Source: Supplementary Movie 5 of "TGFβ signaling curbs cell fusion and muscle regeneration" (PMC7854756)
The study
The authors ask what TGFβ signalling does when differentiated mouse muscle cells (myocytes) form multinucleated myotubes. They mix two labelled populations of primary myoblasts, grown from satellite cells of limb muscle, and film them.

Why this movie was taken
It is the untreated control for two companion movies in which one population received TGFβ1 protein or the TGFβ inhibitor ITD-1. Both populations were differentiated for 2 days at low density, then mixed 50/50 and re-plated at high density. Green: H2B-GFP, nuclei of one population. Red (pseudocolour): SiR-Actin, F-actin, applied to that same GFP population before mixing. Blue (pseudocolour): membrane tdTomato, the other population. Single field, 20× spinning-disk confocal. The methods give one frame every 10 min over the last 40 h of culture; no clock is printed, and the 223 frames would be about 37 h at that interval. The scale bar is unlabelled; the matching figure uses 200 µm.

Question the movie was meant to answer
How do untreated cells of the two populations behave and interact over time, and where do the labels of each population end up?

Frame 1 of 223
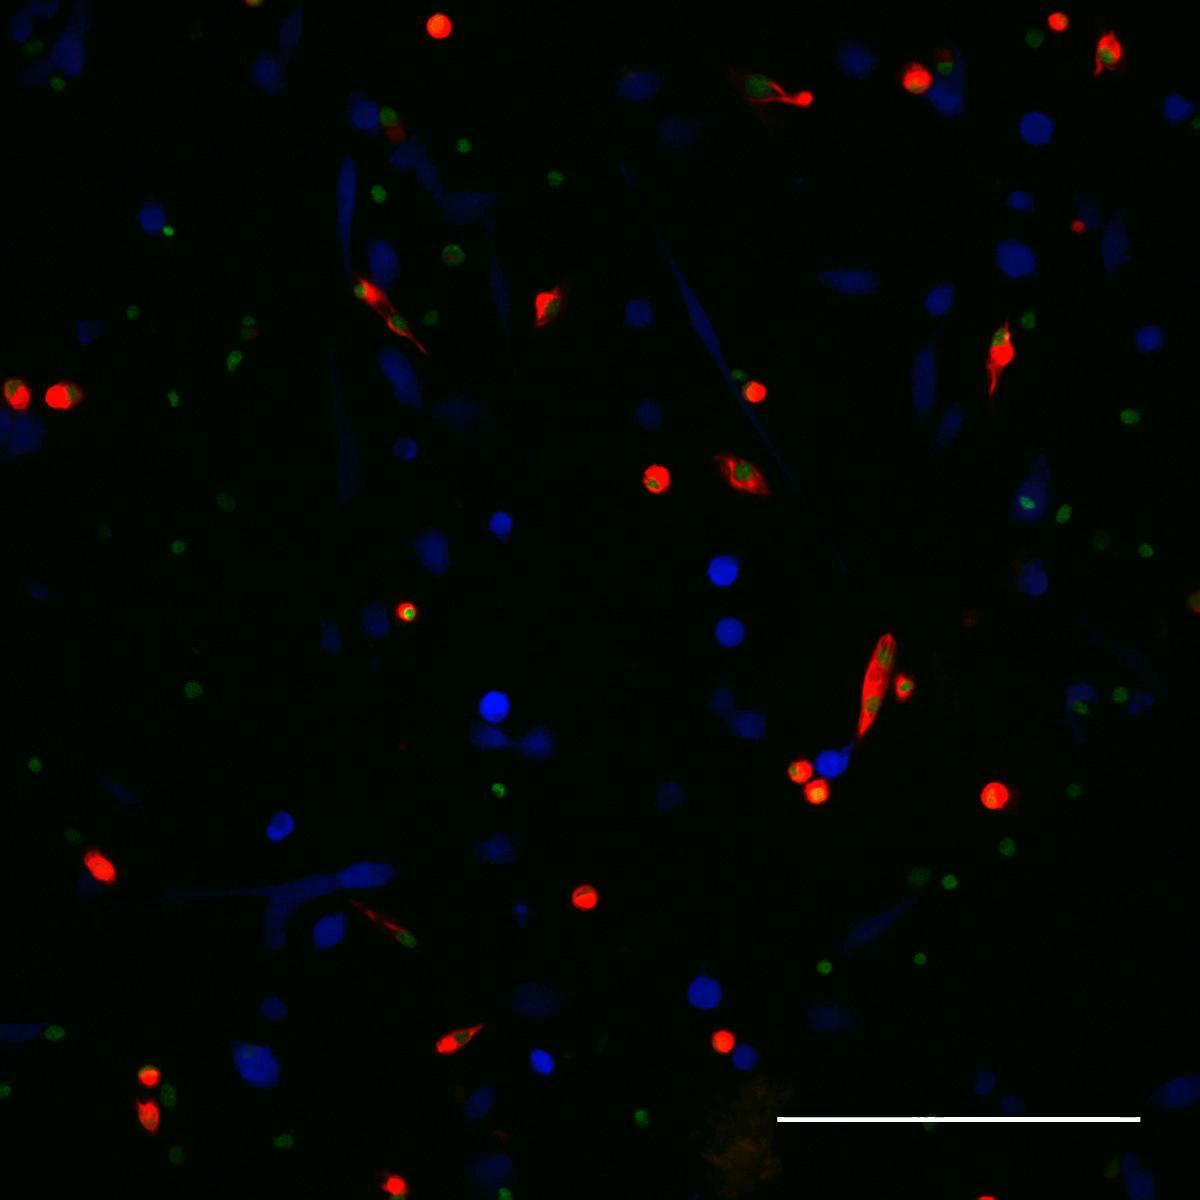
These are primary mouse myocytes, muscle precursors that should mostly have left the cell cycle and are equipped to fuse. In other work, such cells migrate, align, adhere and remodel cortical actin at their contacts. The fusogens Myomaker and Myomerger then help merge the membranes [PMC5461499], and the cells share one cytoplasm holding many nuclei. Mixing the populations makes that merger readable: a syncytium of mixed origin should hold H2B-GFP nuclei within tdTomato membrane, whereas partners from the same population fuse without combining labels. This untreated culture shows the baseline against which added TGFβ1 or its inhibition can be judged.

The culture is still mostly separate cells that are re-attaching after re-plating. Many are round, while others have begun to spread into spindles or send out long, thin processes. SiR-Actin is strong in only some of the GFP population, and many H2B-GFP nuclei have little visible actin signal around them, so the absence of SiR-Actin cannot rule out a GFP-population cell. One actin-rich spindle appears to hold two GFP nuclei, probably a small myotube formed before mixing. A GFP nucleus also lies within the outline of a tdTomato cell; this could be early fusion, but a cell lying above or below would look the same. Extensive mixed syncytia have not yet formed.

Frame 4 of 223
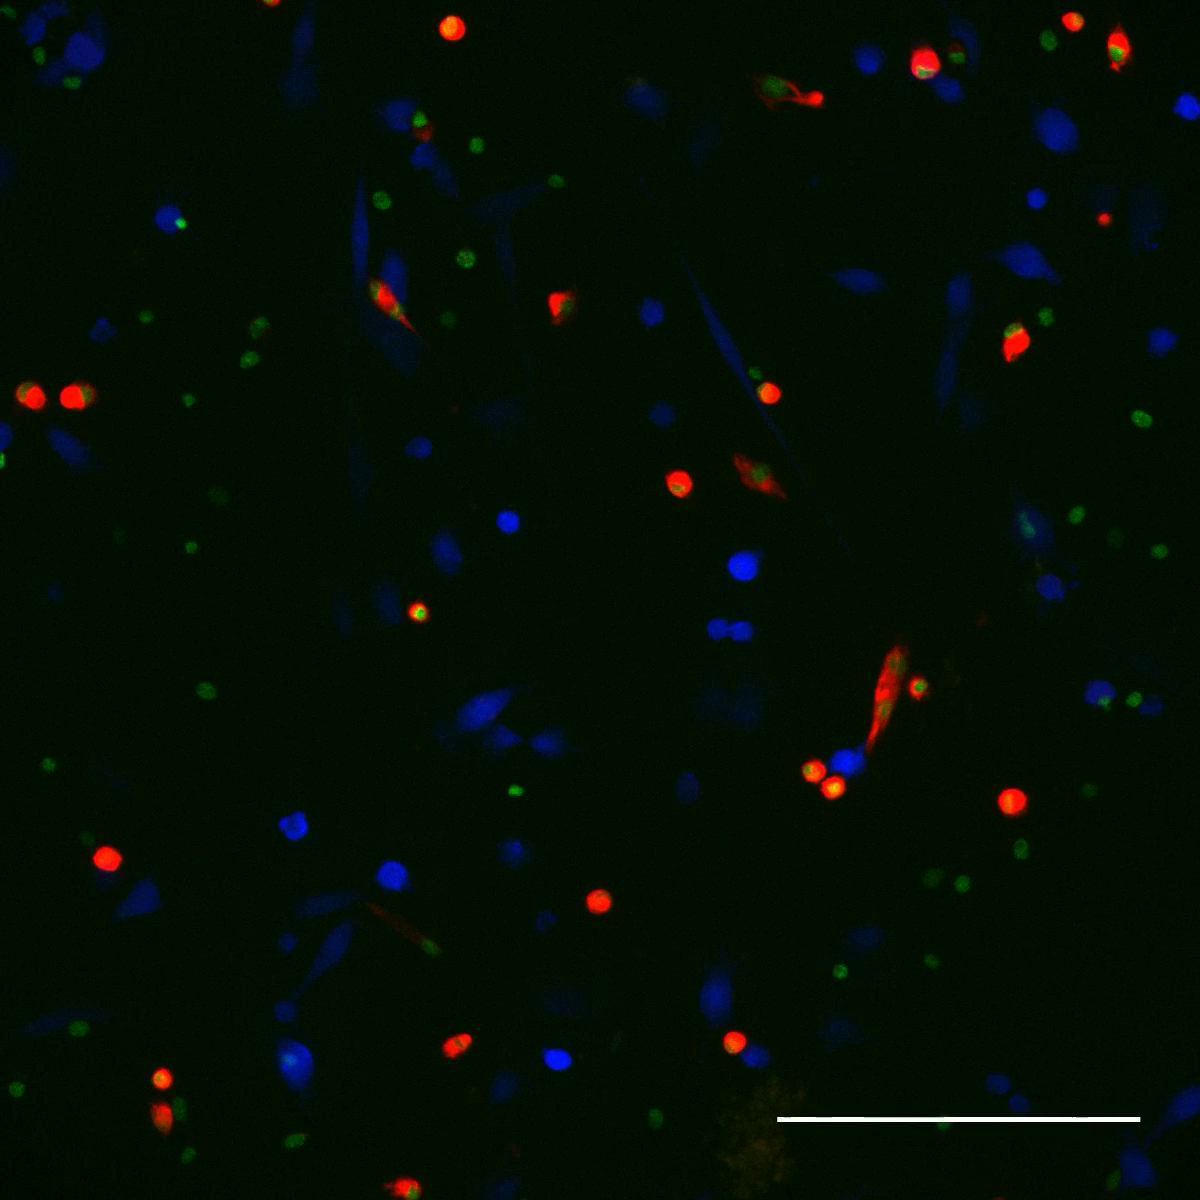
At least one cell in the tdTomato population is still proliferating: a round cell stays single at first, then becomes a doublet and finally two smaller cells joined by a narrow bridge, all within about 30 min. That sequence fits cytokinesis, so two days of differentiation did not take every cell out of the cycle.

Attachment is still being renegotiated in both directions. One round tdTomato cell flattens into a spindle, while a branched neighbour withdraws its long process and shortens, the cell at its far end rounds up, and several SiR-Actin-rich cells pull in their tails. Probably, weak early adhesions are yielding to actomyosin contraction; rounding before mitosis is another possibility for the rounded cell.

The two-nucleus actin-rich spindle touches a tdTomato cell at its tip without detectable label mixing, so contact alone has not produced fusion. The GFP nucleus within a tdTomato outline moves about 16 µm with that cell while neighbouring free nuclei stay put, which modestly favours a shared cytoplasm, though an attached, overlapping cell could do the same.

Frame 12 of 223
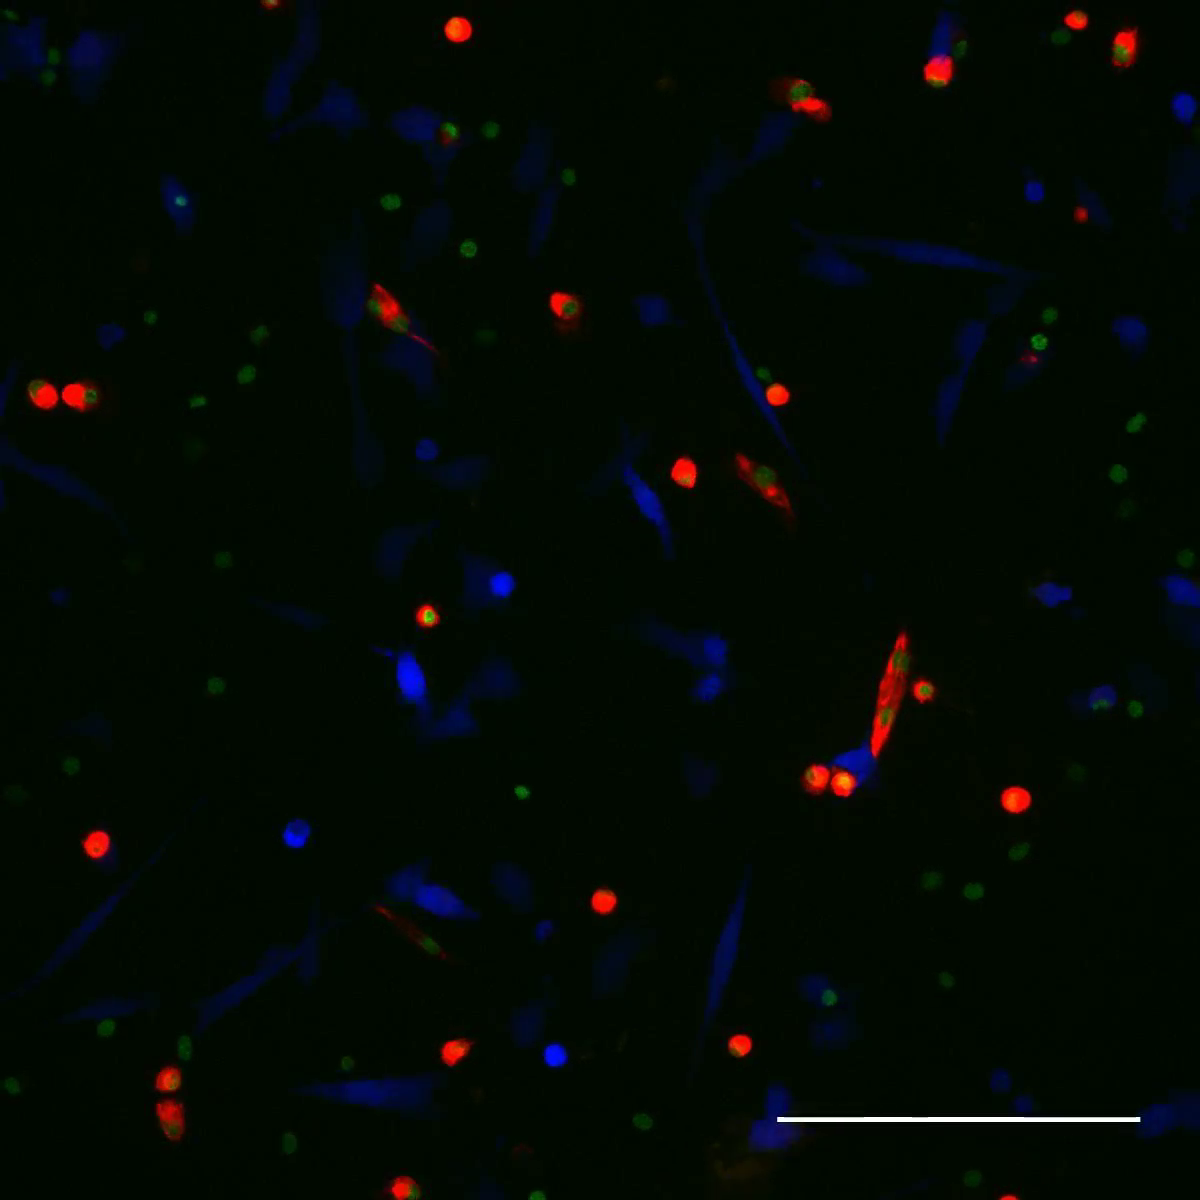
The tdTomato population is now re-attaching in earnest: over about 80 min many of its rounded cells flatten and elongate, including one that goes from a sphere to a spindle as it migrates. Integrin adhesions and polarised actin probably drive this, giving the cells the motility and surface they need to find partners. Most actin-bright cells stay round. SiR-Actin, a jasplakinolide derivative, might slow their spreading, but rounded cells also concentrate the signal, so the comparison is biased.

One mixed cell is already likely. The tdTomato cell holding a GFP nucleus stretches into a spindle and migrates about 85 µm in an hour, then out of the field, with the lobed nucleus inside its outline throughout; a merely overlapping cell would probably have lagged. It was mixed from the first frame, so its fusion was not filmed.

Elsewhere overlap does not establish fusion. One actin-rich cell overlaps a tdTomato cell for several frames, then the two partly separate. The two-nucleus spindle remains unmixed although its tdTomato neighbour has spread against its tip. Another actin-bright cell shrinks, within a few frames, to a small actin patch against a tdTomato cell, its GFP nucleus alongside; fusion with label dilution, engulfment or loss of the cell's contents could each explain this.

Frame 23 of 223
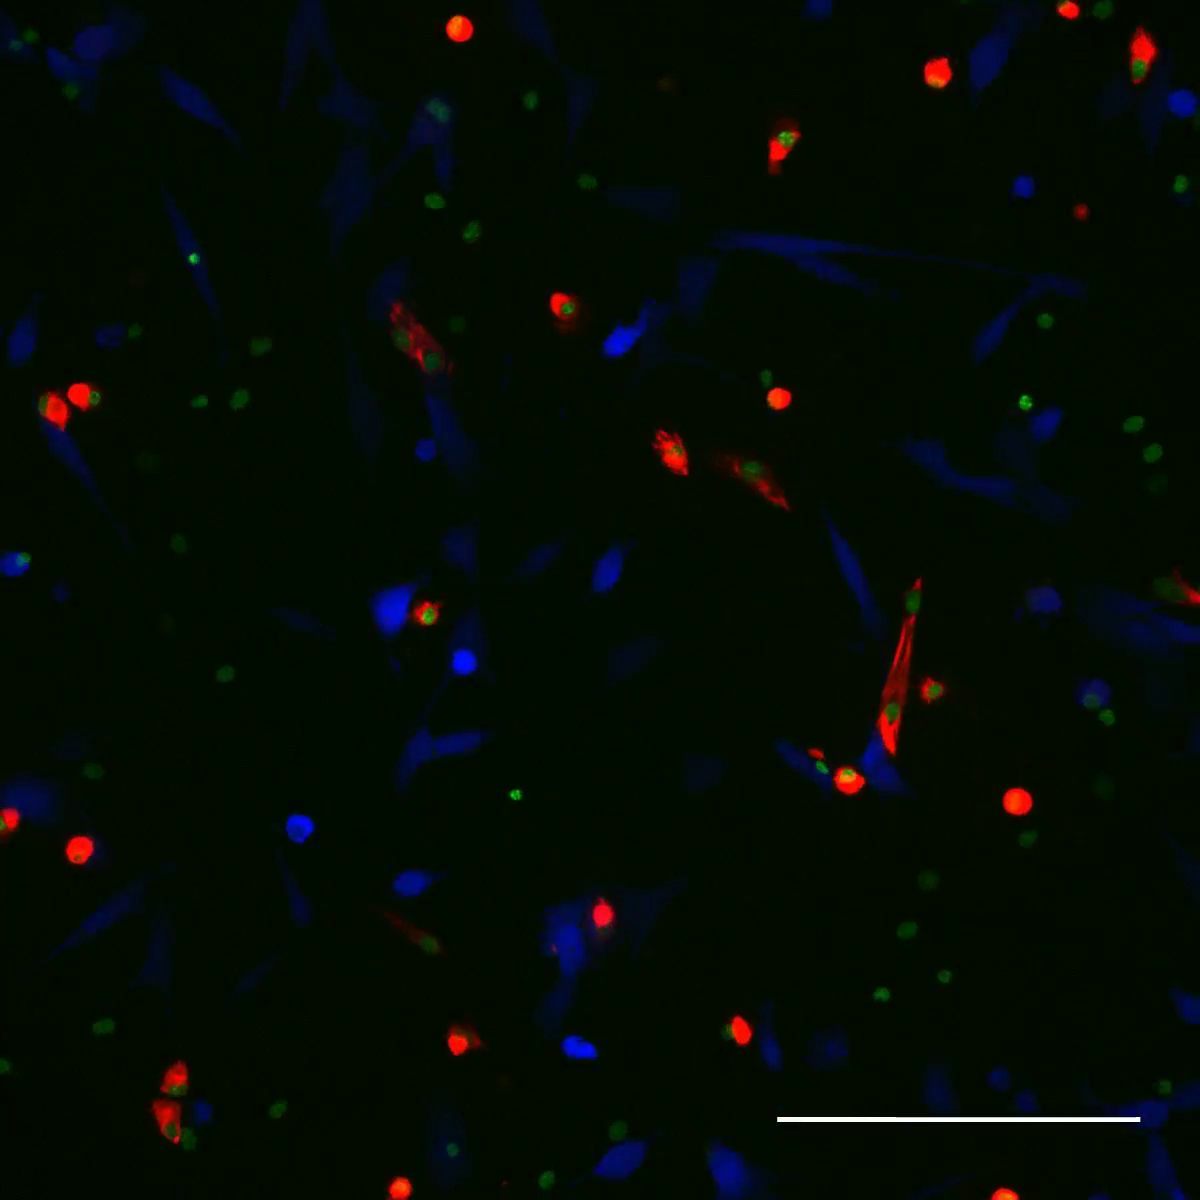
A first fusion between the populations is probably under way near the top edge. A weakly actin-labelled GFP-population cell has lain beside a rounded tdTomato cell since the start; over 20 to 30 min tdTomato spreads around its nucleus while its SiR-Actin patch turns diffuse. Membrane merger explains this better than new overlap, because both labels redistribute together. Two GFP nuclei then move with the cell, the second of unclear origin.

Some actin-rich cells are leaving the rounded state. One that stayed spherical until now sends out short, spiky protrusions, and the two-nucleus spindle lengthens by about a third while its nuclei move apart, with SiR-Actin showing cables between them. Actin-based spreading and traction along these cables probably drive this, so the probe has not blocked spreading.

Loss of SiR-Actin can precede partner contact. Beside the spindle's lower tip, one round cell shrinks to a small actin remnant and a compact GFP body, and only then does a migrating tdTomato cell slide against it. That order favours death and fragmentation over fusion with this cell. The earlier fusion candidate now looks weaker too: its actin patch is gone, and its nucleus is small and bright. Two tdTomato cells converge on an actin-bright sphere without clear label mixing.

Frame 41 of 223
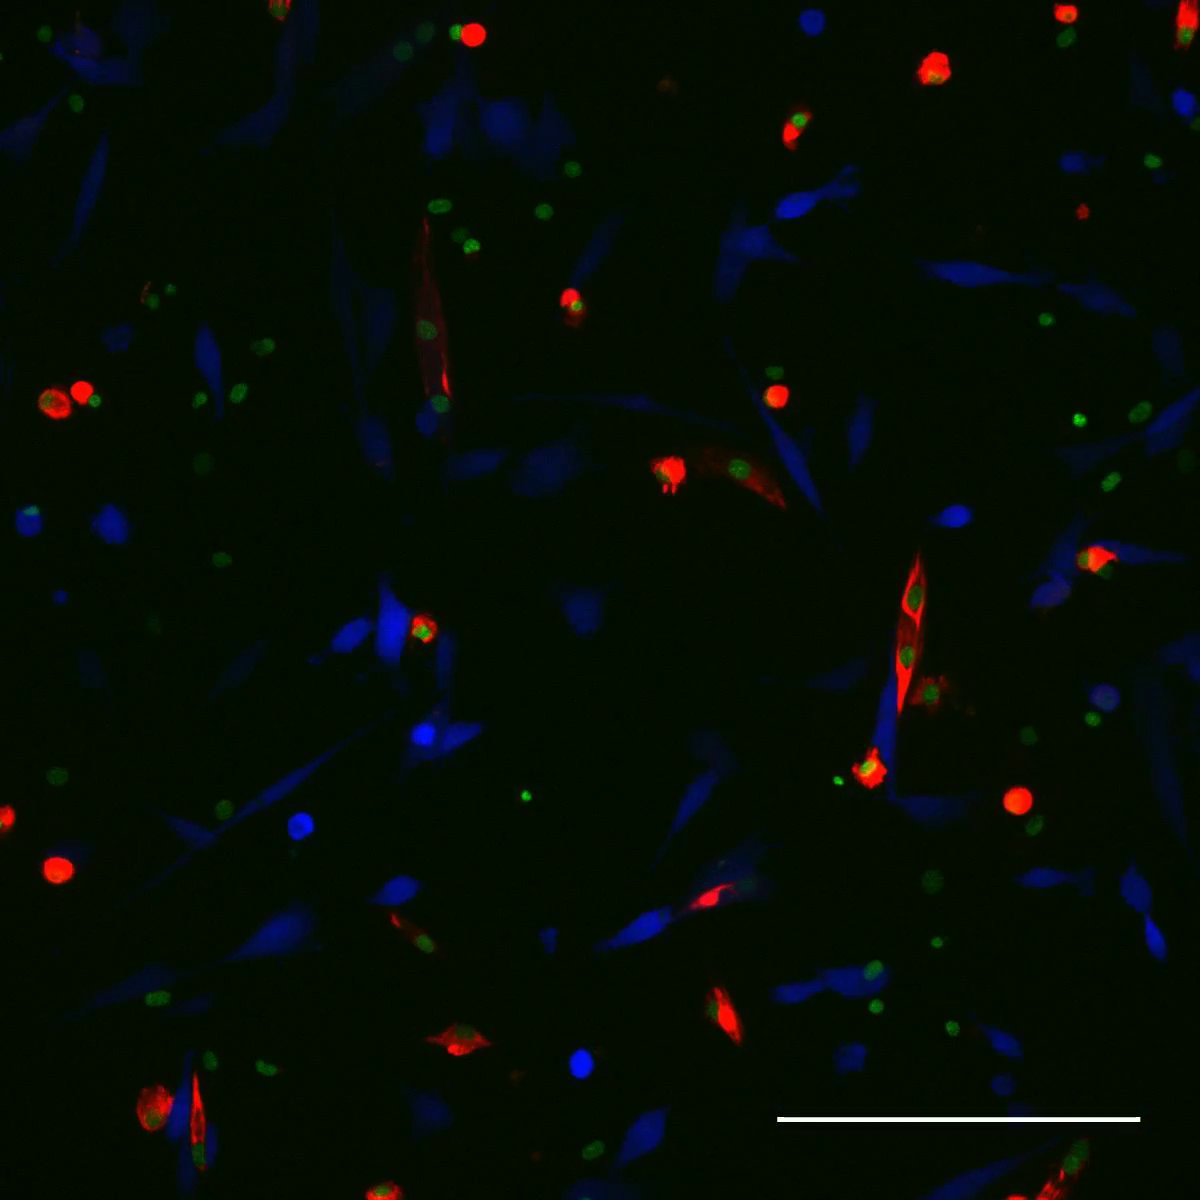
The GFP population is now polarising and aligning, a step that in other work precedes fusion. Over about 3 h, a compact actin-rich cell group with two H2B-GFP nuclei stretches into a long spindle as its SiR-Actin dims. Spreading would thin the actin, but the outline also carries faint tdTomato, stronger than at a nearby free GFP nucleus, so dilution by fusion with a tdTomato neighbour is possible. Near the lower-left edge, one of two clustered cells becomes a narrow spindle between tdTomato cells, with the labels still separate.

Elongation is reversible: the original two-nucleus spindle stretches further, then shortens, and its nuclei return from about 65 to about 28 µm apart, while its tdTomato neighbour stretches in line with its tip, still unmixed.

The actin-bright sphere met by two tdTomato cells is now a strong fusion candidate. Its actin is drawn into a streak, a dim H2B-GFP nucleus emerges beside it, and by the end both lie in one faint tdTomato spindle. A brighter tdTomato cell covered the pair for about an hour and then moved off, so it does not cause the remaining overlap. At the top edge, the two GFP nuclei stay within a faint, elongating tdTomato spindle, probably the mixed cell seen forming earlier.

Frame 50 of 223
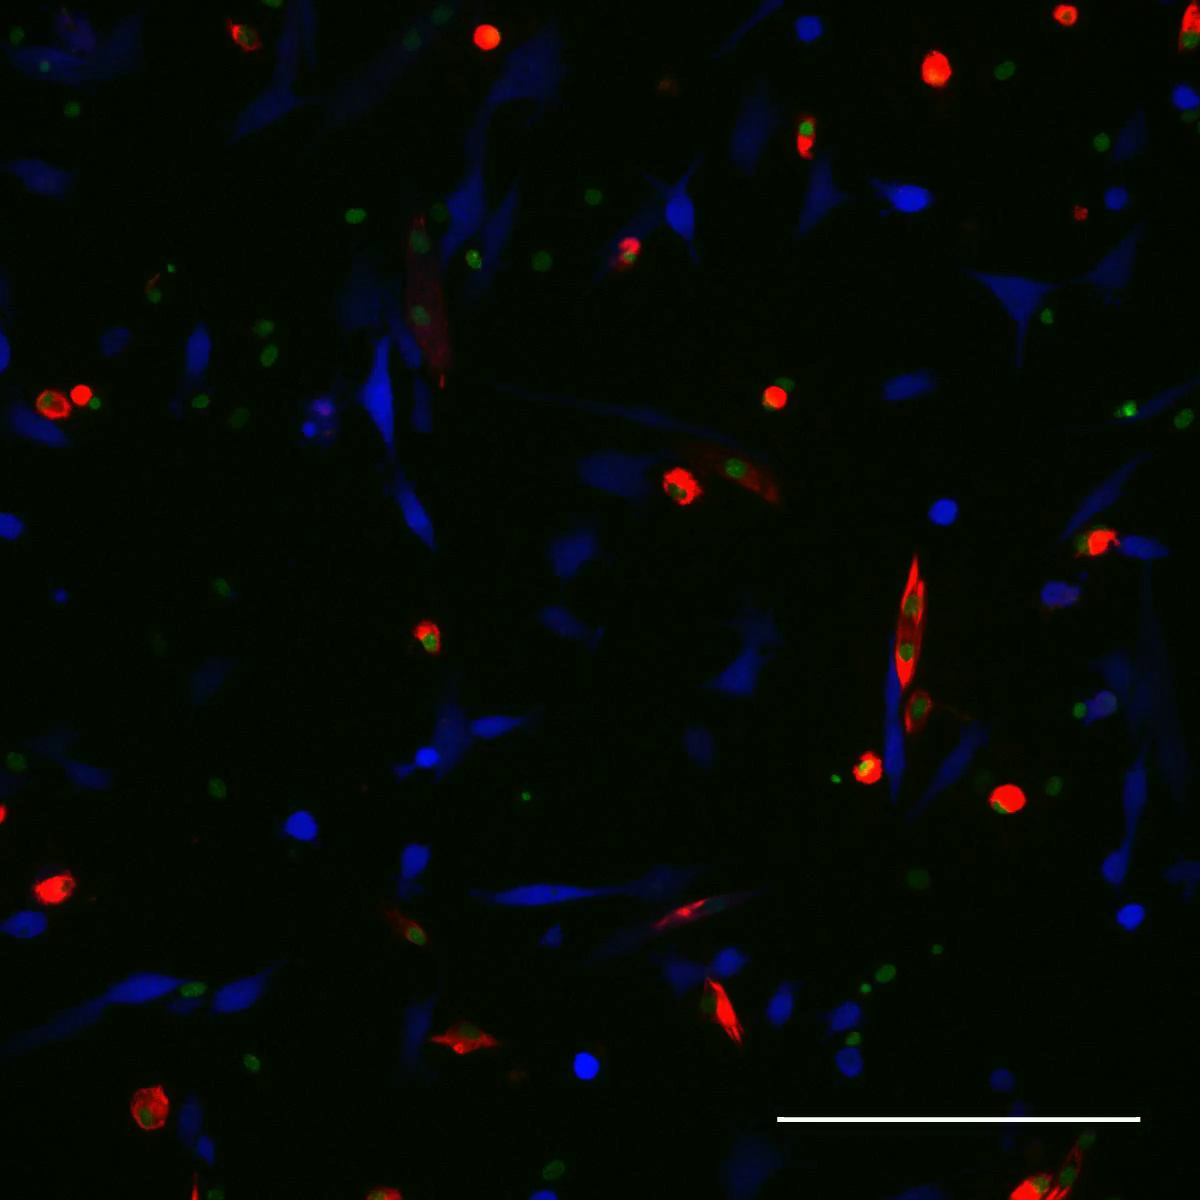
Motility is still sorting contacts, and most of them fail. An actin-bright round cell is left by one tdTomato neighbour and then briefly touched by another, which also leaves, without visible label mixing. At lower left, the narrow GFP-population spindle slides out from between its tdTomato neighbours, so alignment alone did not commit it to fusion.

Two interactions persist. The actin streak lengthens along the axis of a faint tdTomato spindle, with its dim H2B-GFP nucleus keeping pace inside the same outline. This strengthens the case for fusion over debris uptake, though close overlap remains possible. At the top edge, both GFP nuclei shift along with the faint tdTomato spindle, favouring a mixed syncytium.

In the dim SiR-Actin spindle, both nuclei slide about 50 µm toward the upper end while the lower end retracts. They finish about 40 µm apart, close to where they began, supporting transport within a single binucleate cell. The brighter two-nucleus spindle shortens again while a small GFP-population cell polarises beside its lower tip, a possible future partner. Elsewhere, a tdTomato cell appears to break into rounded bodies, probably dying.

